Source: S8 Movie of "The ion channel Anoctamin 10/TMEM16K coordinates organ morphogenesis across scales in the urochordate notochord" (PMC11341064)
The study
The authors study how the notochord, a tubular organ of 40 cells, takes shape in embryos of the sea squirt Ciona intestinalis. They test the role of Ano10, a member of the Anoctamin/TMEM16 family of membrane proteins, using notochord-specific CRISPR, drugs and live imaging.

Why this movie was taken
It belongs to a drug series run alongside the genetic experiments. Three blockers of calcium-activated chloride channels were each applied just before lumens start to form, with DMSO as the control. This embryo was incubated in T16A inhibitor (100 µm as written, presumably µM). Confocal time lapse, single panel. Green: hCD4-GFP, a plasma membrane marker driven in the notochord by the Brachyury promoter. Magenta: Caveolin 1-mCherry, which is reported to be enriched at the apical/luminal domain of notochord cells during tubulogenesis. The printed clock runs from 00:00:00 to 10:00:00 (read as h:min:s) over 21 frames, so about 30 min apart if evenly spaced. Scale and orientation are not stated for this movie.

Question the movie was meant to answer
How do the notochord cells and their luminal regions behave during tubulogenesis when the inhibitor is present?

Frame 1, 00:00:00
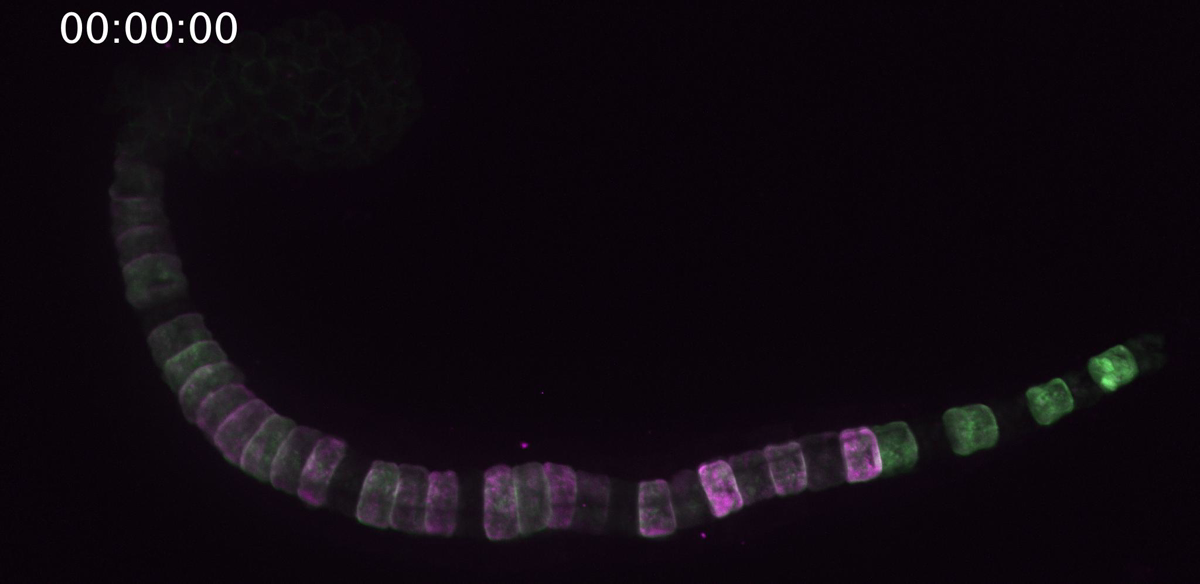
The notochord here is a single file of drum-shaped cells running from the trunk (the rounded mass of faint cells) to the tail tip, and it has not yet begun to hollow out. In *Ciona*, these 40 cells intercalate into a column and then elongate along the tail axis. Each cell next builds apical domains on the two faces that touch its neighbours, and fluid secreted between those faces opens a pocket at each junction. The cells later flatten and crawl along the sheath, so that the pockets tilt, meet and fuse into one tube that stiffens the tail.

Lumen swelling needs ions and water to move into the pocket, so T16A tests whether calcium-activated chloride channel activity contributes; a drug given to the whole embryo cannot by itself single out Ano10.

Intercalation looks complete, with flat transverse contacts between neighbours and no dark pocket between labelled cells. The wide dark intervals are probably cells that did not inherit or express the plasmids, since expression is mosaic. Caveolin 1 still lies around the cell outline and in patches through the cell body, without a focus at the centre of the contacts, so luminal domains are not yet evident. The tail-tip cells carry hCD4 but little caveolin, so they will report shape better than polarity.

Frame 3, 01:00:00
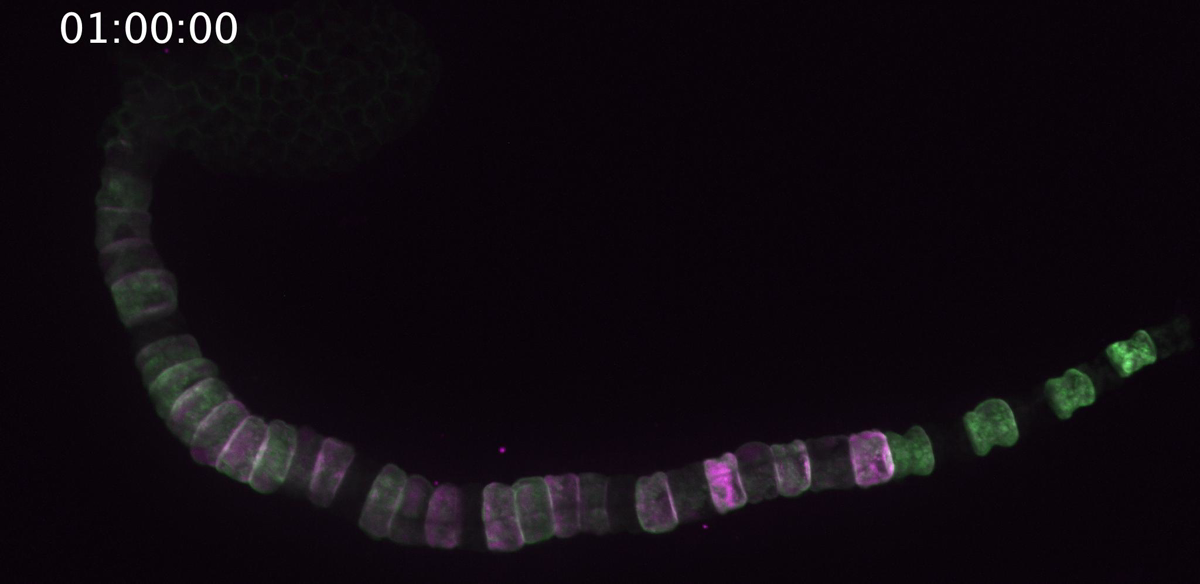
The tail-tip cells are starting to pinch at the waist, the early sign of individual cell elongation rather than lumen opening. Drum-like cells there are slightly notched by 30 min and spool-shaped by 1 h, with a groove around the middle and broad ends against their neighbours. In *Ciona*, a basal ring of actin and myosin squeezes each notochord cell at its equator, which at constant volume pushes the ends apart along the tail axis [PMC3913557]. The same ring probably acts here, although neither protein is labelled.

The labelled tip cells have shifted distally, but each is hardly longer yet, so part of that shift may be the tail straightening. Most cells nearer the trunk remain flat-sided drums, suggesting that tip cells are further along. Caveolin still marks outlines and patches at almost all contacts, with no clear focus. One trunk-side cell is a possible exception: a narrow dark slit near its distal face gains a caveolin-bearing edge by 1 h, which could be an early apical site or an oblique view of the contact. T16A has not prevented waist pinching, and its effect on lumens cannot be judged yet.

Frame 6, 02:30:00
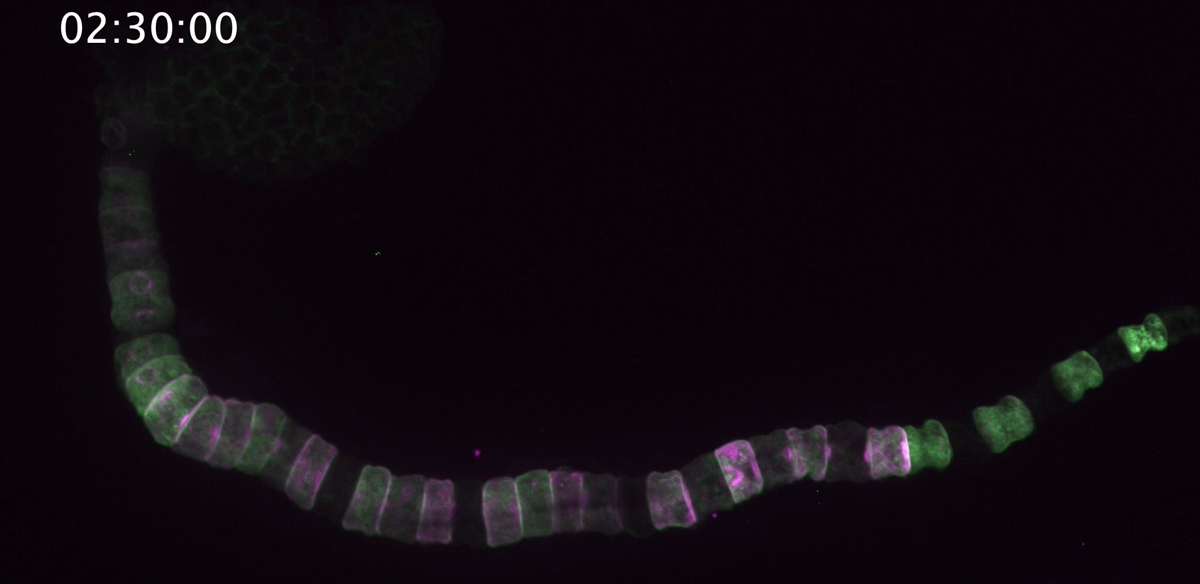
The notochord cells are now building apical domains, and near the trunk the first small pockets seem to be opening. At the tail bend close to the trunk, caveolin 1 spots that were faint at 2 h become small dark-centred rings beside the contacts by 2.30 h, about a quarter as wide as the cell. Their central seat beside the contacts favours pockets, although vacuoles or tilted apical patches remain possible.

Farther along, caveolin gathers into compact foci at the middle of several contacts, clearest in the tail cells just before the hCD4-only group. There, small caps bulge from a cell's end faces toward dim neighbours; no cavity is resolved in them, and they were not evident at 2 h. Many mid-tail cells still carry caveolin along whole faces, so polarization is uneven along the column. In *Ciona*, contraction of actomyosin along these faces concentrates Par3 at their centre before lumens open [PMC13042197], and caveolin may follow that cue.

Waist pinching persists at the tip with little net lengthening. The DMSO embryo of the same series also shows its first curved pocket walls at about this time, so T16A has not blocked, or obviously delayed, lumen initiation here.

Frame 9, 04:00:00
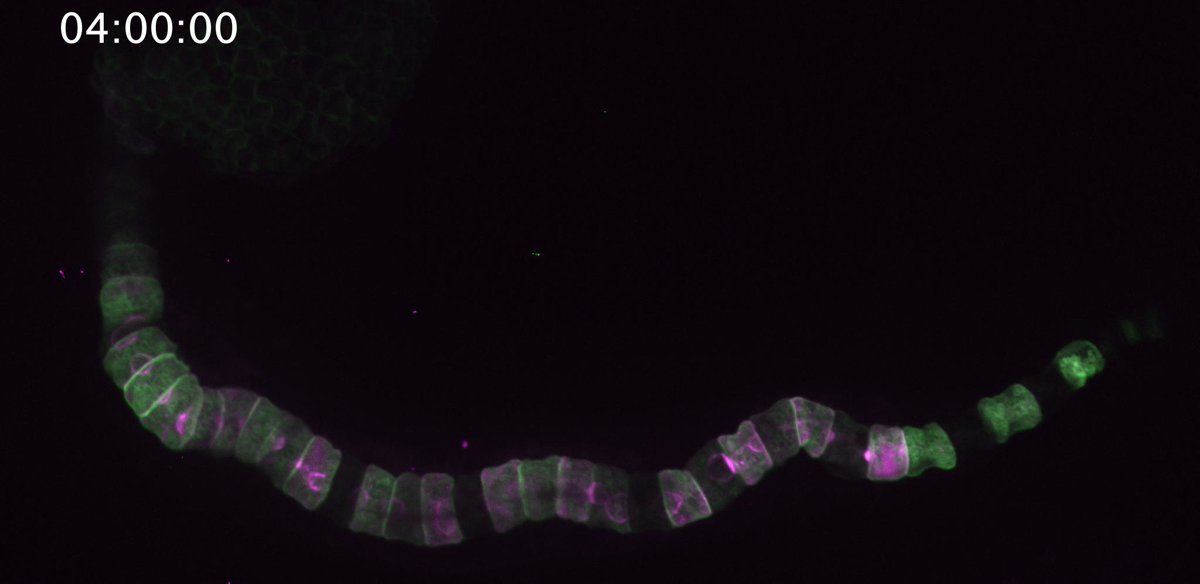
The notochord cells are now opening several small lumen pockets while their caveolin-rich domains still strengthen elsewhere. In the distal bend, a faint round outline beside the caveolin-bright cell at 3 to 3.30 h becomes a dark-centred ring by 4 h, roughly two fifths of the column's width, bulging into its dim neighbour. The trunk-bend rings persist, a thin dome begins to push into an unlabelled cell there, and a mid-tail cell carries a ring from 3.30 h. Opening is scattered along the column and does not spread steadily from one end.

In some mid-tail cells caveolin also forms branched streaks reaching into the cell body, perhaps carriers heading for the apical site or apical membrane folding inward. The cell beside the hCD4-only group shows that a focus can be lost: its distal wedge, clear at 3 and 3.30 h, is gone by 4 h and caveolin fills part of the body, while the proximal cap persists. Retrieval of apical membrane or rotation could explain this.

The cells have hardly lengthened, and the distal column bends more sharply. The last labelled cell fades in the final 30 min, as do the cells nearest the trunk, so both ends are probably leaving the focal plane.

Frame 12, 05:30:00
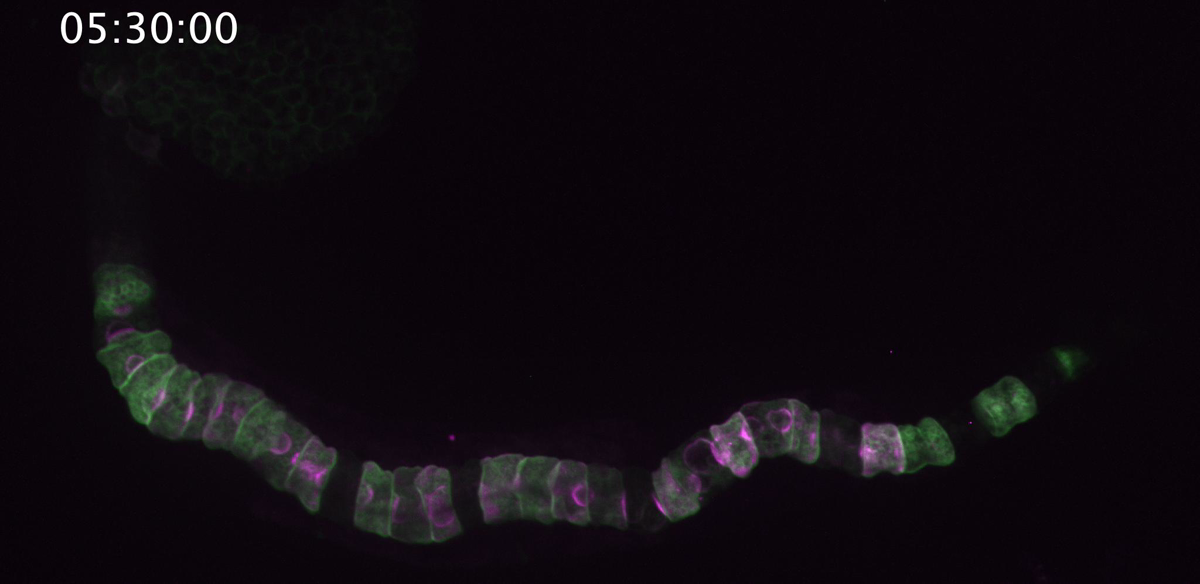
The notochord cells are inflating more of their apical domains into separate pockets, so T16A at this dose has not abolished lumen opening. Caveolin 1 outlines rounded, dark-centred profiles at several junctions. At the crest of the distal bend, a small bulge at 4.30 h becomes a clear ring by 5.30 h. The pocket beside the caveolin-bright cell grows about a third wider between 4 and 5.30 h, and another thin-walled profile appears in the dim cell just before the bend from 4.30 h. Fluid is probably entering all of these.

The pockets bulge mainly into one neighbour instead of forming a symmetrical lens, perhaps because the two cells differ in apical membrane supply or cortical stiffness. Intracellular vacuoles remain possible for some rings. Inflation is patchy: the cell beside the hCD4-only group redistributes its caveolin and its proximal cap weakens.

The trunk-side cells turn foamy, with hCD4 around many small dark compartments. DMSO cells do the same, so this is probably normal vacuolation. The clear difference lies in shape: by 5.30 h the DMSO cells send long thin processes past broad, tilted pockets, whereas these cells stay short, with only a small spur at one edge. With one embryo per condition, this fits a T16A effect without proving it.

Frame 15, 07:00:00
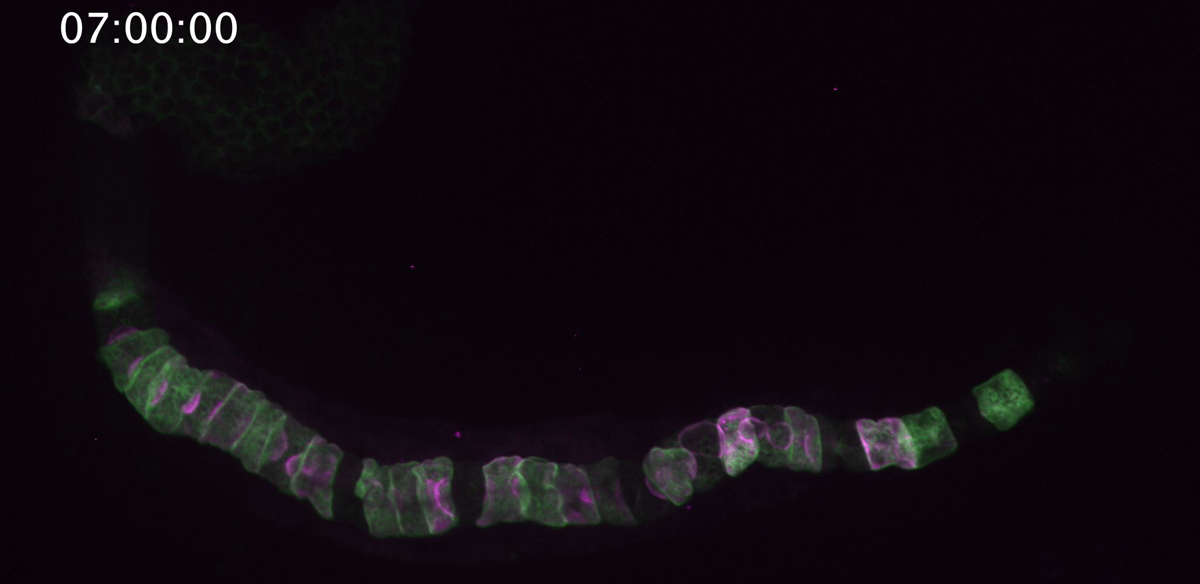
The notochord cells are enlarging a few pockets without joining them. In the distal bend, the large caveolin-outlined pocket beside the caveolin-bright cell keeps widening, by roughly another quarter since 5.30 h, and pushes deep into its dim neighbour. Fluid is probably still entering there, with membrane added to the wall. At the crest, a second rounded profile at the bright cell's other face, faint at 5.30 h and clear from 6 h, lies close to the existing ring by 7 h. The two outlines remain distinct, so this is proximity or overlap, not visible fusion.

Elsewhere progress is uneven. Several trunk-side contacts keep compact, lens-like foci, while a mid-tail ring dissolves into a diffuse patch by 7 h, through collapse, remodelling or a shift out of focus. The hCD4-only cells now turn foamy too.

The first sign of a changing contact appears distally: between 6.30 and 7 h the nearer hCD4-only cell begins to overlap its caveolin-rich neighbour, as expected if their shared face tilts or bulges. Small spurs persist at a few cell edges, but most cells remain short with upright contacts. In the DMSO embryo the lumens already join across several cells by about this time, so connection lags far behind here.

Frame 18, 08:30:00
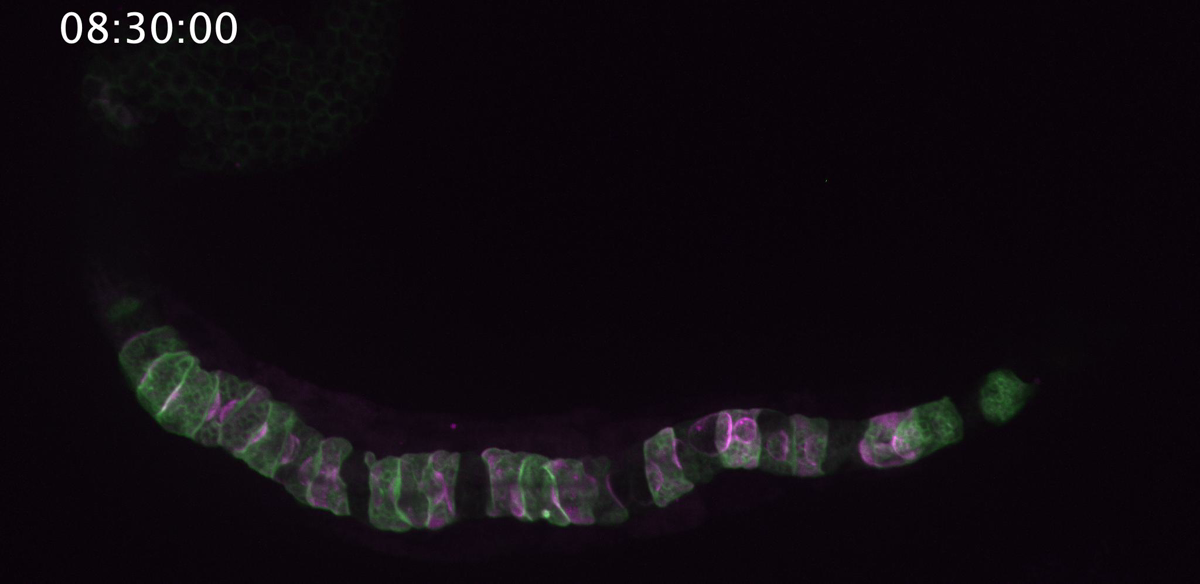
The notochord cells are still starting and reshaping separate pockets, and the tube has not joined. Near the trunk, a contact with no focus at 7 h gains caveolin 1 by 7.30 h and has a lens by 8.30 h, so apical sites still form late. Two neighbouring foci draw closer across one cell, whose middle thins while its edges stay broad. Swelling pockets may be squeezing it, but they have not merged. Another lens flattens into a bright line along its contact, through deflation, spreading or rotation.

In the distal bend, the pockets on both sides of the bright cell now press into that cell as well as its dim neighbours: their walls cross its borders at 7.30 to 8 h, and one ring lies wholly within its outline by 8.30 h. The direction of bulging can therefore shift, though overlap in projection could contribute.

The cell beside the hCD4-only group regains a proximal domain at 7.30 h and a curved domain by 8.30 h. Its hCD4-only neighbour now overlaps it with a rounded end, so tilting of their contact may have brought apical membrane into view rather than rebuilt it.

Foamy compartments are coarser in trunk-side and distal cells, as in DMSO. Most cells remain short, with broadly transverse contacts.

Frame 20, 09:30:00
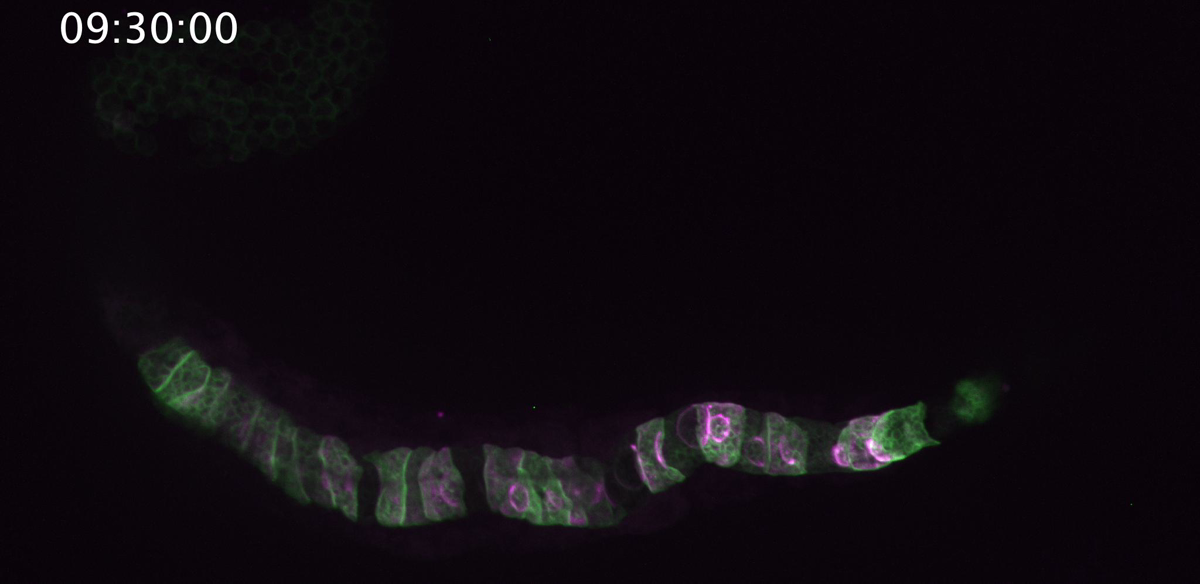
The notochord cells are still opening and reshaping separate pockets, with no continuous tube. In the mid-tail group, bright caveolin 1 wedges on two contacts thicken into lenses at 9 h, and one has opened into a clear dark-centred ring by 9.30 h, so lumen formation continues late. The thin-walled pocket in the dim cell just before the distal bend persists, pressing against the cell beside it, whose caveolin-lined face is now concave.

Established pockets are not simply growing. The ring in the bright bend cell keeps nearly the same diameter while its caveolin wall brightens, so apical membrane may be accumulating there without more swelling, although a changed optical section could contribute.

Caveolin thickens along the curved contact with the hCD4-only group. The nearer hCD4-only cell, which overlaps that contact with its rounded proximal end, hollows its opposite, distal face and extends pointed edges, perhaps crawling along the sheath or indented by an unseen pocket. In the DMSO embryo comparable edges grew into long processes hours earlier.

Trunk-side foci fade as the cell outlines there blur, so defocus is the simpler explanation. Most cells stay short.

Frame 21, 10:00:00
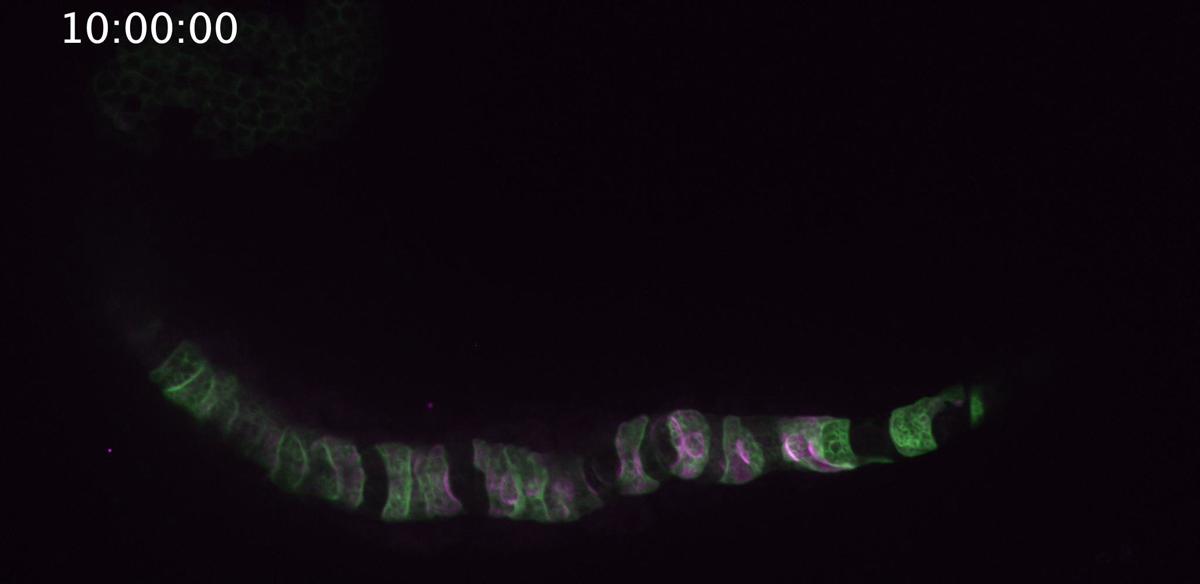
The notochord ends the movie with separate pockets and no continuous tube, but one distal cell now looks as if it is starting to crawl. The nearer hCD4-only cell sends a thin process, more than half as long as the cell is wide, from one edge along the side of its unlabelled neighbour, lengthening the pointed edge seen at 9.30 h. In *Ciona*, notochord cells migrate in both directions and flatten along the sheath once lumens reach a certain volume, which lets the lumens connect [PMC7661463]. This step has probably begun here, at least locally.

A foamy, hCD4-rich cell is sharp near the tail tip where only a blur lay before, so defocus, not loss, best explains the earlier fading there. The distal bend also straightens, and this change of optical section limits comparisons. The bend cell's ring is thinner-walled and slightly smaller in this view. The cell before it now has a thin middle and broad edges, probably indented by pockets on both sides.

The DMSO embryo has a long continuous lumen with thin, stretched cells by 8 to 10 h. Pockets can therefore form under T16A, while crawling and fusion lag strongly; small pockets may not trigger crawling, or the drug may act on crawling more directly.

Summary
The *Ciona* notochord becomes a tube when a single file of cells elongates, builds apical domains on the faces between neighbours, and secretes fluid there to open pockets. The cells then flatten and crawl along the sheath until the pockets fuse. Here the embryo starts at 0 h as unhollowed drums, and tail-tip cells pinch at the waist by 1 h. By 2.30 h Caveolin 1 gathers into central foci at some contacts and outlines small dark-centred rings near the trunk. Pockets are clear at several scattered junctions by 4 to 5.30 h, and one distal pocket widens by roughly two thirds between 4 and 7 h. New lenses and rings still form between 7.30 and 9.30 h, while other domains fade, spread or reappear. Cells become foamy, first near the trunk (4 to 5.30 h) and then distally (6.30 to 7 h). From 7 h one distal pair of cells begins to overlap, and at 10 h one of them extends a thin process that may be early crawling. Pockets remain separate and most cells are short.

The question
With T16A present, notochord cells still pinch (1 h), focus Caveolin 1 apically and open small pockets (2.30 h), and enlarge some of them (4 to 7 h), so the drug at this dose does not abolish lumen initiation. The DMSO embryo of the series shows first pocket walls at a similar clock time, but its cells send out long processes by 4 to 5.30 h and share a continuous lumen by about 7 to 7.30 h. The T16A embryo reaches neither general crawling nor a continuous tube by 10 h, so the later steps, lumen growth, crawling and connection, are the ones most affected. In the NPPB embryo no clear pockets open, and the NS3728 embryo keeps small separate ones by 9 h. These are single embryos, starting stages may differ slightly, and a drug on the whole embryo cannot identify Ano10 as the target; that needs scored replicates and the notochord-specific CRISPR results. Mosaic labelling and focal drift, especially at both ends, leave some junctions unscored.

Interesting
Pockets first bulge mainly into one neighbour, notably the dim cells at the distal bend (4 to 7 h), then also press into the bright cell between them (7.30 to 8.30 h). Adjacent cells may differ in cortical stiffness or apical membrane supply, and the balance may change, or marker overexpression may bias the bulge. The early asymmetry is fairly sure, the shift less so because projections overlap, and the cause is not known. Three-dimensional imaging with both cells labelled, plus laser ablation of one cortex, would test it.

Pockets open but crawling barely starts. In *Ciona*, cells migrate and flatten once lumens reach a certain volume [PMC7661463], so undersized pockets may fail to trigger crawling, or T16A may act on crawling through another route. The lag against DMSO is clear in these two embryos; the order of cause is a guess. Drug washout, or adding the drug only after pockets have opened, would separate these. The foamy compartments do not explain the lag, because DMSO and untreated control cells fill with them too.

Apical domains seem changeable: the cell beside the hCD4-only group loses its distal focus by 4 h and its proximal cap later weakens, then both sides carry strong caveolin domains by 8.30 h. Apical identity may need continued stabilization, perhaps by lumen pressure. I am only moderately sure, since the contact with its neighbour tilts or bulges from 7 h and could hide or reveal the same membrane. Faster volumetric imaging with a Par3 or Par6 reporter would test it.

